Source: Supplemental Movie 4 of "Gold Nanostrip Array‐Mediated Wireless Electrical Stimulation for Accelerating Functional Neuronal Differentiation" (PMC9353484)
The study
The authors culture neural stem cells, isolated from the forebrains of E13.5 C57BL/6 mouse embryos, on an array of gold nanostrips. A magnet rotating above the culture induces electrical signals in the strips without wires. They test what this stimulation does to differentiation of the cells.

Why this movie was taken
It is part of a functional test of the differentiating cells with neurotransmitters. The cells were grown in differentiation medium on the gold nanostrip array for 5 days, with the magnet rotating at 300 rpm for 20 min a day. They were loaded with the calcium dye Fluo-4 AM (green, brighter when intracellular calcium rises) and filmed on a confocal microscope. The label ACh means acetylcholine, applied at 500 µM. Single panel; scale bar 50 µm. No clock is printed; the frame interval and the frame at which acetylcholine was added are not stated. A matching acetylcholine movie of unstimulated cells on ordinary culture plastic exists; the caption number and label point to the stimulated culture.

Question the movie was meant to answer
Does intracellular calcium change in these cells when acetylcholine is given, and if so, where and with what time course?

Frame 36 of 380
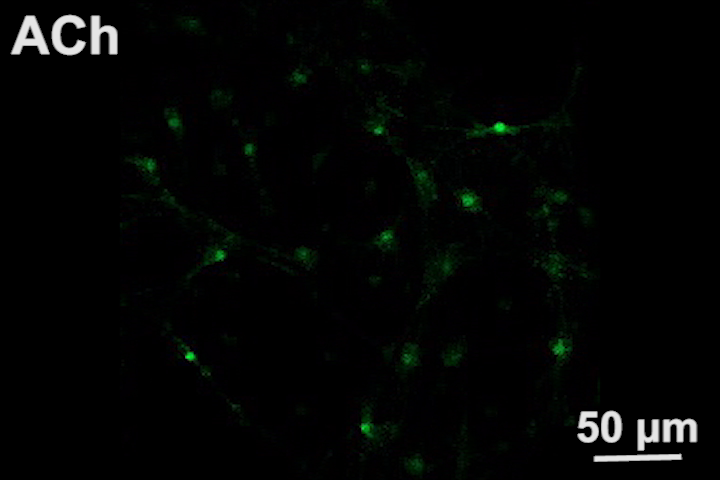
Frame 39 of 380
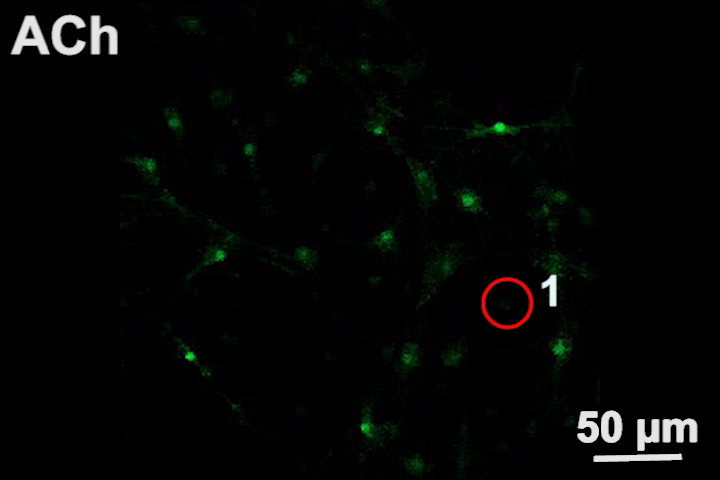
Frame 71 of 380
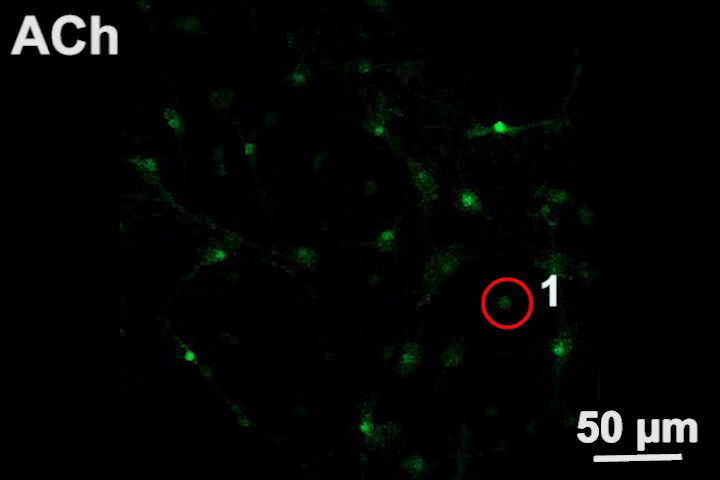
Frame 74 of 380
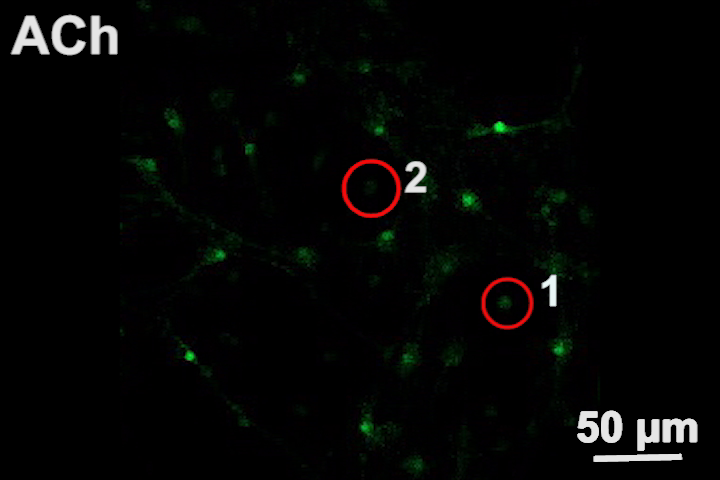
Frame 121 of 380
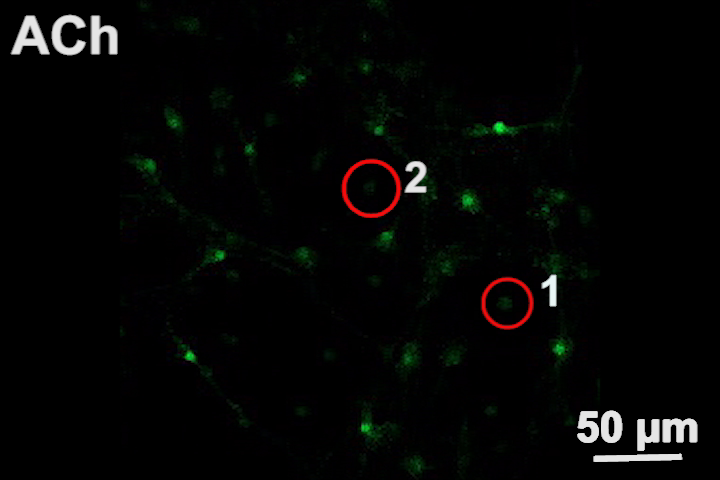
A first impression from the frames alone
Only dim, mostly rounded bodies without visible processes respond; bright, process-bearing cells stay flat. Seen: every clear calcium rise starts in a near-dark body, most of them rounded and without processes, while the bipolar cell and other bright somata hold their level. Established: Fluo-4 is not ratiometric, and a flat cell shows most signal where it is thickest, around and over the nucleus. Inference: the responders may be a separate population, such as flat glia-like cells or progenitors of which only the nuclear region shows, rather than the neuron-like cells a functional test would be expected to report on. Alternatively, the bright cells are nearly dye-saturated, hold dye in compartments, or have small fractional changes lost in noise.

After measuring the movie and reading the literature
Acetylcholine excites small dim cells, not neuron-like ones
In one film of stem-cell cultures said to have become working neurons, ten small dim cell bodies, eight of them with no visible process, raised calcium after acetylcholine, while none of 22 brighter cells, nearly all joined to processes, showed a comparable rise.

What cannot be settled comes first: no marker, blocker, dye calibration or vehicle film accompanies this movie, so who the responding cells are is untested. What is seen is a split between cells.

The film holds 76 distinct images, each shown five times. Ten bodies respond. All begin dim, at 3-10 counts, and climb 2.4- to 8.4-fold between images 9 and 17. Eight have no visible process; one lies on or against a beaded process and one is scored by what is probably a neighbouring body. Nine rise once; only cell 2 peaks three times. Of 22 brighter somata, 21 joined to processes, none shows a comparable rise; their pooled change is -0.3% +- 0.5%. One drifts upward by about a tenth without a transient. A responder-sized rise in counts would have been found in every bright cell, a 20% rise in most, a 10% rise in half.

Shape matters as well as brightness. Among objects of F0 4-26, 8 of 18 isolated bodies respond and 0 of 47 with processes do, although many of those 47 are pieces of neurite and the detection missed the one responder on a process. Ten isolated dim bodies stay silent, so dim and round does not predict a response.

I favour a separate population, such as progenitors, neuroblasts or glial-lineage cells. Fetal mouse neocortical progenitors already signal to nicotine and oligodendrocyte progenitors oscillate to muscarinic agonist. The slow transients suit store release, which is inference. The specific idea of flat glial nuclei gains no support: responders are as narrow as bright somata and show no skirt, though the black level could hide one.

The chief rival is the dye: changes of a few percent, as reported for Fluo-4 AM neurons in slices, would be invisible here. Against total insensitivity, a bright process-bearing soma nearly triples in the sister GABA film; that also shows the split is not general to this culture. In the day-10 plastic ACh film one soma rises about 20% and returns. The pattern therefore repeats in 0 of 3 other calcium films, none a true replicate.

The paper plots only cell 2 for acetylcholine, visibly a dim round body, and describes its triple peak as that of 'the differentiated NSCs'. It does not report the flat bright cells. Its neuronal stains are from other fields. The split is unreported and weakens, without refuting, the neuronal reading. It is one field; that non-neuronal precursors answer acetylcholine is known.

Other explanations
1) Dye or dynamic range (about 22%): bright cells respond but by less than 10-20%, because dye is near saturation, compartmentalised or resting signal is high. For: Fluo-4 is not ratiometric; Fluo-4 AM neuronal signals are 1-3% in slices (PMC11727817). Against: equal-sized rises in counts would be seen in 220/220; pooled bright change is -0.3% +- 0.5%; dim objects with processes are flat too, 0/47, though many are neurite pieces; a bright soma nearly triples in the GABA film, at other settings.
2) Responders are neurons or young neurons with unseen processes (about 13%). For: (422,244) on a process; black-clipped surroundings. Against: neurites of other cells are visible at the same settings.
3) Focus, flow or addition artefact (about 3%). Against: stable positions, flat neighbours, cell-specific onsets, cell 2 repeats; onset does not follow distance from the first responder (rho 0.14, p 0.69).
4) Spontaneous activity (about 2%): no addition mark or vehicle movie, so not testable; ten onsets within 9 images make it unlikely.

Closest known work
Nearest: PMC3464277 (opened), undifferentiated fetal mouse neocortical progenitors raise fluo-3 signal to nicotine, DHbE-sensitive. Same: cholinergic calcium in precursors. Differs: neurospheres, 2-min sampling, no comparison with neuron-like cells.
PMC9007940 (opened): human oligodendrocyte progenitors, muscarinic oscillations. Differs: human, purified.
PMC2744676 (opened): review of cholinergic receptors and calcium in progenitors.
PMC11727817 (opened): Fluo-4 AM favours glia, neurons 1-3%. Differs: slices; there glia are the brighter cells, here responders are dimmer.
PMC8534573 (opened): spontaneous calcium activity in differentiating stem cells.
PMC10820734 (listing only).
Left as new: within one field of a culture presented as functional neurons, ACh responses sit in dim, mostly process-free bodies and not in the process-bearing network.

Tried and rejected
Saturation of the display as cause (only the bipolar cell clips). Too little sensitivity to equal rises in counts (220/220 found). A small pooled rise in bright cells (-0.3% +- 0.5%). Spread outward from the first responder (rho 0.14). Size difference from bright somata (none). A broad flat-cell skirt (not seen, but clipped). Overlaid labels read as cells. 'Dim and round means responder' (only 8 of 18). My earlier by-eye list of 17 isolated bodies gave 8 responders too and is replaced by the automatic one. A check returned nothing and was rerun as a check.

